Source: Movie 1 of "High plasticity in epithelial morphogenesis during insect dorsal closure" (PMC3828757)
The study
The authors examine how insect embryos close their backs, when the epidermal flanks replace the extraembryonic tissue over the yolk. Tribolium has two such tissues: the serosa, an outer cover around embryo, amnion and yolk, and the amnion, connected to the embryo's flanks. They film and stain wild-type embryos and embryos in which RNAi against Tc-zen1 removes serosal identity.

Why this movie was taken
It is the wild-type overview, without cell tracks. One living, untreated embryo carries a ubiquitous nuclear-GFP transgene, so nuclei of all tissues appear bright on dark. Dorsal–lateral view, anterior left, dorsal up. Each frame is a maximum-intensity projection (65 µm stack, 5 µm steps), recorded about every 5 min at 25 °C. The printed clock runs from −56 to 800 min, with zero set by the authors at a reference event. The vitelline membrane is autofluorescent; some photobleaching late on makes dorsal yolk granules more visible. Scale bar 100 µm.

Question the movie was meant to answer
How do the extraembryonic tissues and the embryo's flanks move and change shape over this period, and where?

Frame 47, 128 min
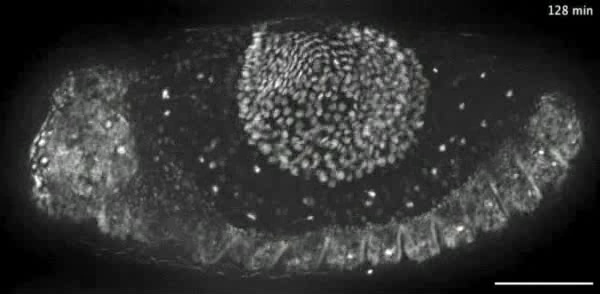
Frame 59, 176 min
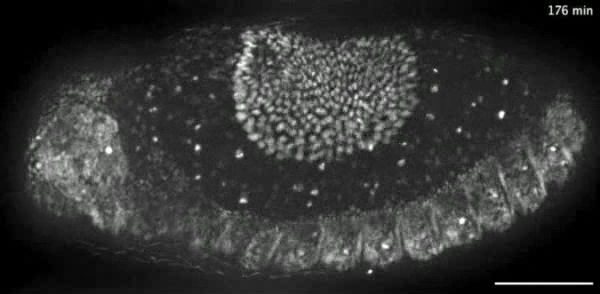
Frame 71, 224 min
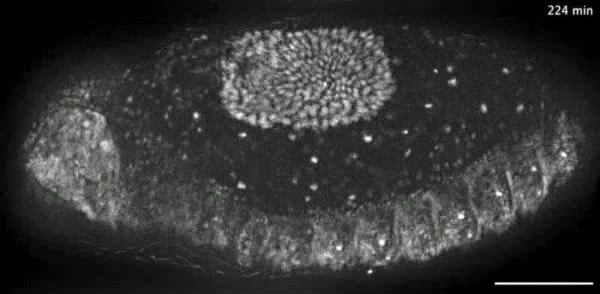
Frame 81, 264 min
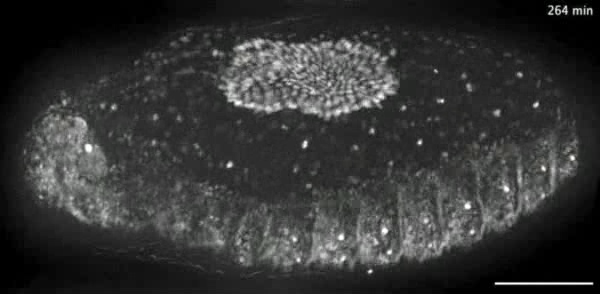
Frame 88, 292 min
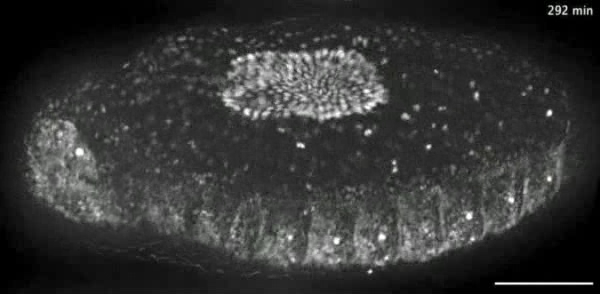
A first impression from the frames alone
Slow rhythmic swings of the egg contents that start after the serosa becomes a disc and fade as it shortens. Seen (measured in the notes): trunk and head shift about 5 µm in opposite dorsoventral directions and back roughly every 15 min from about 130 to 350 min, while the eggshell stays still. The dorsal notch of the serosal mass comes and goes with the swings. The rhythm fades in the interval when the mass shortens from its rear. Inference: a slow contractile oscillator in serosa, amnion, yolk or embryo may work during dorsal organ formation. The roughly 20 min bursts of serosal retreat before 80 min could be the same oscillator. The background does not mention a rhythm. Sampling every 4-5 min could alias a faster movement.

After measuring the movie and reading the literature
Known rhythmic waves rock the closing beetle embryo
While one beetle embryo closed its back, its body and yolk rocked back and forth inside a motionless eggshell about every 12 to 16 minutes, a real movement that the source paper already describes as rhythmic waves.

Two tests come first because they limit the claim. Fast imaging of a wild-type embryo and a tissue-specific force readout do not exist in this set, so the motor is untested. And a direct test for the same rhythm during serosal retreat was negative: 0 of 32 image tiles.

What is seen is real. After the serosa has shrunk to a patch on the back, one wild-type embryo rocks inside its egg. At 130-350 min 31 of 32 tiles are rhythmic, median 14.5 min, and at 450-700 min 1 of 30. Positions range over about 5 µm while the eggshell stays still to a few hundredths of a pixel. Head opposes trunk in 15 of 16 swings picked on the trunk, but in only 12 of 18 picked on the head. Each swing is abrupt and then relaxes. Intervals shift from mostly 16 to mostly 12 min, Spearman -0.59, p = 0.02. The clock gives 4 min per frame but the supplement's table says 5, so absolute periods may be longer.

It repeats, less widely: 11 of 24 tiles at 12 min in wild-type Movie 3 and 12 of 24 at 13 min in the RNAi Movie 6. In RNAi brightfield Movie 9, pulses last minutes with stillness between, but the gaps are irregular, 10-46 min. That argues indirectly against a hidden fast twitch.

The movement is not new. The source paper describes propagating posterior-to-anterior waves that drive cells back and forth, begin once the serosa has contracted dorsally, and subside late in its degeneration. It draws the zigzag tracks in Fig. 4 and reports that embryos without serosal identity have them too. Fig. S1D plots amniotic distances from this very movie, jittery early and calm later, without comment. I could not confirm the direction of travel at this sampling.

The first reader suggested that retreat bursts are the same oscillator. Bursts exist, and a 2025 paper reports contraction waves that continue past rupture at similar frequency (PMC12538966). But the early gaps are uneven, 24, 16, 12, 8, 32 min, and no tile passes the rhythm test. I put it at 15%.

Verdict: observation confirmed; slow rhythm supported, its source untested; the finding is in the source paper. What is left is measurement in a single embryo: period, amplitude, waveform and a modest shortening. Imaging at 10-30 s from before rupture to serosal degeneration, in several wild-type and RNAi embryos with serosa and amnion marked separately, would decide the rest.

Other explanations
1. Stage, eggshell or registration movement: excluded, below 1%. Shell SD 0.03 px against 2.6-3.5; head opposed to trunk in 15 of 16 events.
2. Aliasing of a fast twitch: about 10%. Against it: similar period at 4 and 5 min sampling (14.5, 12.1, 13.4 min), and in RNAi Movie 9 at 1-min sampling the head is still between pulses lasting minutes. But that is a mutant at 22 °C with only 2 pulses inside the 1-min stretch. No wild-type test exists.
3. Embryonic muscle as the driver: about 10%. For: strong trunk motion. Against: it stops as the embryo ages. Untested.
4. Serosa as the only motor: about 5%. Against: rhythm in 1 RNAi embryo without serosal identity (12 of 24 tiles) and the authors' statement. It could still contribute in wild type.
5. Retreat bursts and later swings are one oscillator: about 15%. For: 17 of 22 gaps between speed peaks are 12-16 min and the train is nearly unbroken; PMC12538966 reports waves continuing after rupture. Against: 0 of 32 tiles rhythmic during retreat; gaps before 100 min are 24, 16, 12, 8 then 32 min; no overall speeding up of the train (Spearman -0.12, p = 0.59). A 4-min frame also makes 12-16 min gaps between peaks easy to get, and I ran no null for the gap count.

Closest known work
Nearest: PMC3828757 (source, opened): same movement, window, fade and RNAi comparison. Left as new: numbers only (period, amplitude, waveform, head-trunk opposition, modest shortening of the period in one embryo).
PMC12538966 (BMC Bioinformatics 2025, opened in passages): repeated contraction waves in Tribolium extraembryonic membranes before rupture, continuing after it at similar frequency, abrupt contraction then long relaxation. Differs: covers the time around rupture, not the hours of dorsal closure, and calls the waves a novel finding.
PMC4786423 and PMC11274815 (opened by word search only): same tissues, no relevant match for the rhythm words.
PMC5851697 (Megaselia) seen only as a search result.

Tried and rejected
- My first reading that the RNAi brightfield pulses speed up: rejected. All gaps are 32, 29, 20, 10, 26, 10, 14, 46 min (Spearman -0.14, p = 0.73); the first four alone gave the impression, and later peaks are small.
- An accelerating pulse train from rupture on: rejected as shown.
- Wave direction by lagged correlation: not resolved.
- Left and right flanks in Movie 3: dorsoventral step r = -0.77 at lag 0, lengthwise r = 0.02; mirrored dorsoventral motion, not pursued.
- Whole-frame speed peaks gave a median 25 min in Movie 3 and 15 min in Movie 6, at odds in Movie 3 with the 12 min tile period; full cycles of alternate direction are missed by peak picking at 5 min.
- Movie 3 serosa region gave 23 min, not 12, in line with the authors' remark that the serosa follows its own programme.
- Head trace alone peaked at 8.0 min at 100-200 min and at 10.8 min at 260-360 min, rear trunk at 10.6 min at 260-360 min.
- Simple spectra of Movie 9 uninformative.
- Serosal edge finders failed before about 110 min and after 400 min, or jumped at 84 min; discarded there. First tracking script failed on a library argument and was rewritten.

